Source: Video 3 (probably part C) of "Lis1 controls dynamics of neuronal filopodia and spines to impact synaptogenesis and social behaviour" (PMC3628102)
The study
The authors ask what the Lis1 gene does in dendritic filopodia and spines after neurons have migrated, comparing normal mice with mice carrying one working copy, and test the role of RhoA signalling by blocking its effector, Rho kinase (ROCK).

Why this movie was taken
It is part of a FRAP test of actin incorporation into filaments. Dissociated mouse hippocampal neurons, 12-14 days in vitro, express GFP-actin (bright on black) from an AAV2 vector. A 488 nm laser bleaches a dendritic protrusion, usually a spine. Three images precede bleaching; later ones are 0.5 s apart for 180 s, at 37°C with a 100X objective. In part C, 10 µM HA1077 and 10 µM Y-27632 were given for 1 h beforehand. Single panel; no clock or scale bar visible.

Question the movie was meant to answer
How does GFP-actin fluorescence in the bleached protrusion behave over time after bleaching?

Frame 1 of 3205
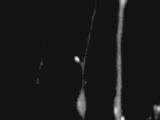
Two stretches of hippocampal neuron cross the field: a thick, smooth process, probably a dendritic shaft, and a much thinner neurite that swells into a spindle-shaped varicosity. The thin neurite carries a protrusion with a compact head on a short, narrow neck, the shape of a spine, although so slender a parent could also be a fine dendritic branch or even an axon.

GFP-actin labels both free monomers and filaments. The head far outshines its neck and parent neurite, so actin is concentrated there, most likely as a dense filament network, since free monomer alone would spread more evenly through connected cytoplasm. In spines generally, these filaments treadmill, adding subunits at barbed ends and losing them at pointed ends, with cofilin speeding disassembly. RhoA, acting through ROCK and LIM kinase, restrains cofilin and also drives myosin contractility. Lis1 loss is thought to disturb this Rho signalling; if this is the inhibitor-treated series, ROCK has already been blocked for an hour.

The head still holds its full signal, so this is probably the pre-bleach state, and the head is the likely target. Bleaching will destroy the fluorescence but should spare the filaments; any return will then report unbleached actin entering through the neck and replacing bleached subunits, while a persistent deficit will indicate slowly exchanging filaments.

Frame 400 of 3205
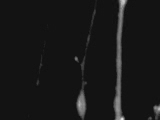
The spine-like head has lost its fluorescent actin to the bleach and is now refilling with unbleached GFP-actin, confirming it as the target. After three pre-bleach images it drops below detection, regains roughly a tenth of its signal within a few images, lingers there, then climbs to about 30%. The varicosity and the thick process keep their signal, so the loss is local rather than a focus change.

The file appears to hold about 214 images, fewer than 0.5 s spacing over 180 s would give, so this is roughly 12 s after bleaching at 0.5 s per image, or 20 s if the file spans the full 180 s. Monomer crosses a spine neck in under a second and makes up only about 12% of spine actin [PMC4122166], so the small early return is probably monomer. The slower climb probably reflects bleached subunits leaving filaments and fluorescent ones replacing them. The head already outshines its neck again, as expected if incoming actin is being incorporated. Its smaller outline may only reflect dimness, so shrinkage is not established.

In the thick process, a bright actin patch shifts along the shaft and leaves view, suggesting movement of an actin-rich structure, although local disassembly could contribute.

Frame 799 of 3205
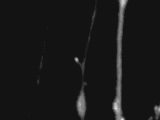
The spine-like head keeps exchanging bleached actin for fluorescent subunits: its GFP-actin rises from about 30% to about half of its pre-bleach level by mid-interval, then shows little further change. The nearby varicosity does not brighten with it, so the gain is local. This brings the head to roughly 25 to 43 s after bleaching, depending on the image spacing, too slow for monomer diffusion alone and consistent with treadmilling filaments turning over in tens of seconds. In cultured rat spines, GFP-actin recovers with a time constant averaging 17 s and ranging widely [PMC4122166], so this head's half-recovery at about 18 to 32 s is on the slow side but not far from that spread. The late hold may be exaggerated by file compression, which leaves the head unrefreshed for many frames, so it does not show that fast exchange is ending. The neck becomes traceable late on, perhaps through actin entry or assembly there, although it appears in one step and a slight tilt or focus shift could also reveal it.

In the thick process, a bright actin patch enters from beyond the field and advances along the shaft to a bulge on its flank. This resembles a travelling ruffle or zone of assembly; whether it is the patch that left earlier is unknown. ROCK inhibition might favour such activity, but the treatment is uncertain.

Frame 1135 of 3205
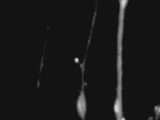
The spine-like head is still gaining fluorescent actin, rising from about half to nearly three-quarters of its pre-bleach signal. The varicosity and thick process brighten too, by about a tenth, so a small focus or illumination change contributes; relative to the varicosity the head still gains about a third, reaching roughly 70%. This point lies roughly 36 to 62 s after bleaching. Continued replacement of bleached filament subunits fits best. The flat start and sudden mid-interval jump partly reflect when the compressed file refreshes this region, so they do not date a real pause or burst of exchange.

The head rounds up from a tilted oval as its neck fades, leaving a short stump at the parent. The actin network may be reorganising, with filaments concentrated in the head and little in the neck, though a tilt could produce the same look. The dim neck does not mean the head has detached.

On the thick process, the actin patch stops travelling and its angular bulge smooths, then draws closer to the shaft, as if a ruffle were settling or its cortex remodelling.

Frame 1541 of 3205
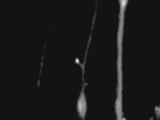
The spine-like head gains little net fluorescent actin over this interval: it dims by about a sixth towards the middle, then returns to about its starting brightness, near three-quarters of the pre-bleach level. The varicosity and thick process do not dim with it, so the dip is local. This point lies roughly 50 to 85 s after bleaching. Replacement of the fast-exchanging filaments may be nearing completion, but the wavering signal makes a plateau uncertain. Treadmilling can continue without net gain if incoming fluorescent subunits balance those leaving, and the total amount of actin in a spine also fluctuates.

The neck becomes traceable again down to the parent as the head returns to a tilted oval, confirming continuity. This may reflect actin redistributing between head and neck, or a slight tilt or focus shift, which could also explain the head's dip.

On the thick process, the actin patch travels back along the shaft, briefly reverses, then leaves view as the flank flattens. The earlier arrest was therefore a pause rather than settling. Its shuttling suggests a mobile actin-rich structure or shifting assembly zone.

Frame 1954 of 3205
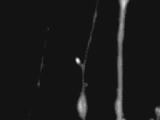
The spine-like head resumes its net gain of fluorescent actin and by the end of the interval matches its pre-bleach brightness. Part of the last rise is shared, because the varicosity, parent neurite and thick process also brighten by several percent at the same moment; relative to the varicosity the head reaches nearly 90%. This point lies roughly 64 to 108 s after bleaching. The head brightens and lengthens along the neck axis before it appears to hold steady, but that hold is not evidence of a plateau, since the compressed file stops refreshing the head. Bleached filaments are probably still being replaced, perhaps including a slower-exchanging pool. Net actin assembly could also add signal, since recovery reports exchange only if total actin stays constant. The longer outline hints at such growth, but a brighter head also looks larger, and a tilt could lengthen it.

The thick process develops a shallow swelling partway along the shaft, with no bright travelling patch there; local cortical remodelling or cytoplasmic redistribution is possible.

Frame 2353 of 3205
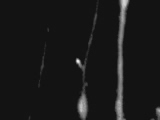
The spine-like protrusion adds fluorescent actin to its neck while its head dips and recovers. The head dims by about 15 to 20% early on, then returns to nearly its starting level; meanwhile the neck brightens and thickens until the two form a continuous club. This point lies roughly 77 to 131 s after bleaching. The head's recovery means that the neck's gain need not be actin lost from the head: filaments may be extending into the neck or assembling there from fresh monomer. The dip and return also show that the amount of actin in the head fluctuates, so the recovery reports more than replacement of bleached subunits. A tilt could contribute, as the faint neighbouring neurite also becomes more continuous, but the varicosity ends little changed.

In the thick process, a bright actin patch shows at the edge of view and, almost at once, at the flank bulge, so it probably travelled in. It lingers as the bulge sharpens, then moves back along the shaft and out of view as the flank smooths. This repeat suggests recurrent, ruffle-like assembly or trapping at a favoured site. The shallow swelling farther along flattens, so it was transient.

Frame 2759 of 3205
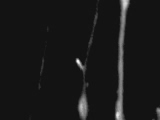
The spine-like protrusion now fills its neck with actin, turning from a head on a dim stalk into an almost even finger. The bright zone spreads from the head toward the parent neurite, mostly in the first two-thirds of the interval, and then holds. The tip stays nearly in place and bright, so the protrusion is not lengthening; its neck gains fluorescent actin without an obvious loss from the head. Total GFP-actin in the protrusion now exceeds its pre-bleach amount, by about 28% outright and 17% relative to the varicosity, and replacing bleached subunits cannot by itself produce an overshoot. New filaments probably assemble in the neck or extend into it from the head. This point lies roughly 90 to 154 s after bleaching. In cultured rat spines, bleaching itself is often followed by enlargement and by overshoot of the starting fluorescence, for unknown reasons [PMC4122166], so the laser may have prompted this growth. The parent and varicosity do not brighten and the faint neighbouring neurite fades, arguing against a general focus gain, though a local tilt remains possible. Lower contractility under ROCK inhibition could favour this shape, if that was the treatment.

In the thick process, a bright actin patch enters late from beyond the field and reaches the base of the flank bulge, supporting recurrent travel into this site.

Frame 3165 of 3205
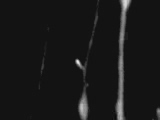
The spine-like protrusion gains little further fluorescent actin in its head, while its neck loses some of the signal it had just acquired. The base of the neck dims and thins gradually around and after mid-interval, turning the even finger back into a tilted oval head on a fainter stalk that still joins the parent. The protrusion's total falls by about a tenth, back to about its pre-bleach amount once the field's own brightening is allowed for. This point lies roughly 104 to 177 s after bleaching. The neck filaments were therefore probably short-lived, disassembling or drawing back toward the head, though a slight tilt could contribute. Head signal may be near exchange balance, but this reshaping makes a final plateau, or the size of a stable fraction, uncertain.

The small neighbouring protrusion persists, with no lasting change in size beyond flicker.

In the thick process, the actin patch advances into the flank bulge, which rounds out and holds; the patch then slides back along the shaft the way it came and leaves view within about 2 to 4 s as the flank flattens. Departure along the shaft therefore explains its loss better than disassembly in place, and the bulge's enlargement again coincides with the patch's presence.

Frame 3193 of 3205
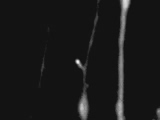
The spine-like protrusion changes little in the last moments of the recording, as expected, because this interval covers only about two acquired images, or 1 to 1.6 s. Its brightest actin draws into a slightly rounder spot at the tip while the neck stays dimmer but continuous with the parent. This may extend the withdrawal or disassembly of neck filaments seen just before, but a shift this small could equally be a slight tilt.

The head ends as the brightest part of its neurite, at about 95% of its pre-bleach signal, or a little over 80% relative to the varicosity, while the whole protrusion is back at about its starting amount. Actin has therefore re-concentrated there to a level well beyond what diffusing monomer alone would produce. Most of the return probably reflects filament turnover, with some net assembly and reshaping mixed in. A small stable, bleached fraction could account for the shortfall in the head, but fluctuating actin content and reshaping could too, so its size cannot be fixed from this protrusion.

The thick process keeps a low flank bulge with no travelling patch, and the small neighbouring protrusion is unchanged.

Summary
Neurons shape spines with actin filaments that continually exchange subunits. Here GFP-actin starts concentrated in a spine-like head on a thin neurite (frame 1), and bleaching darkens it while neighbouring structures keep their signal. The file appears to hold about 214 images, so times are given for 0.5 s spacing and, second, for a 180 s span. The head regains about a tenth of its signal within a few images, about half by 18 to 32 s and its full starting brightness by about 64 to 108 s, or nearly 90% relative to the varicosity. Fluorescent monomer probably crosses the neck in under a second and then replaces bleached subunits as filaments turn over, which would explain the slower rise.

The protrusion also remodels. Between about 77 to 131 s and 90 to 154 s actin fills the neck, making an even finger whose total GFP-actin exceeds the pre-bleach amount; by the end the neck dims and a head on a stalk returns. Recovery therefore mixes subunit exchange, probably the main part, with net actin gain. Meanwhile, an actin patch repeatedly travels along the thick process to one flank site and back, and the flank bulges when it is there. Genotype and ROCK inhibition remain inferred, so neither can be credited with this behaviour.

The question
The movie answers largely for this protrusion. Fluorescence in the bleached head falls below detection, then reaches about 30% of its pre-bleach level by frame 400, half by frame 799, nearly three-quarters by frame 1135 and about 100% by frame 1954; it ends at about 95% (frame 3193). The field brightens by 10 to 20% late in the movie, and relative to the varicosity the head ends a little over 80%. The apparent steps and pauses are not reliable, because file compression leaves the head unrefreshed for long stretches. The neck's gain and loss (frames 2759 and 3193) show that total actin and its distribution changed during the measurement, so a stable fraction cannot be read off, and the uncertain image spacing limits the half-time. One protrusion cannot show an effect of Lis1 or ROCK.

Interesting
1. The protrusion switches from head-and-neck to finger and part of the way back within about a minute, its tip staying nearly in place. Neck filaments may assemble and disassemble separately from those in the head. Confidence is moderate, because tilt could contribute. Three-dimensional imaging with a membrane marker, plus Arp2/3 or formin inhibition, would test this.

2. The actin patch in the thick process visits one flank bulge repeatedly (frames 799 and 2759), sometimes stopping, reversing and leaving the way it came. Classical actin waves in young neurons widen the shaft too, but arise only once or twice an hour and move nearly always outward [PMC4805541], so this shuttling patch may be something else, such as a roving ruffle. Confidence is high that it recurs, low about mechanism. Kymographs over a wider field would separate travel from local assembly; myosin II or Arp2/3 inhibition would probe the drive.

3. The bleached protrusion overshoots its starting GFP-actin by up to 28%, or 17% relative to the varicosity (frame 2759), before falling back. Bleached spines in cultured rat neurons often enlarge and overshoot, for unknown reasons [PMC4122166], so the laser itself may provoke actin assembly; spontaneous fluctuation is the alternative. Confidence is moderate in the overshoot, low in its cause. A second actin colour that is not bleached, and lower laser power, would separate exchange from growth.

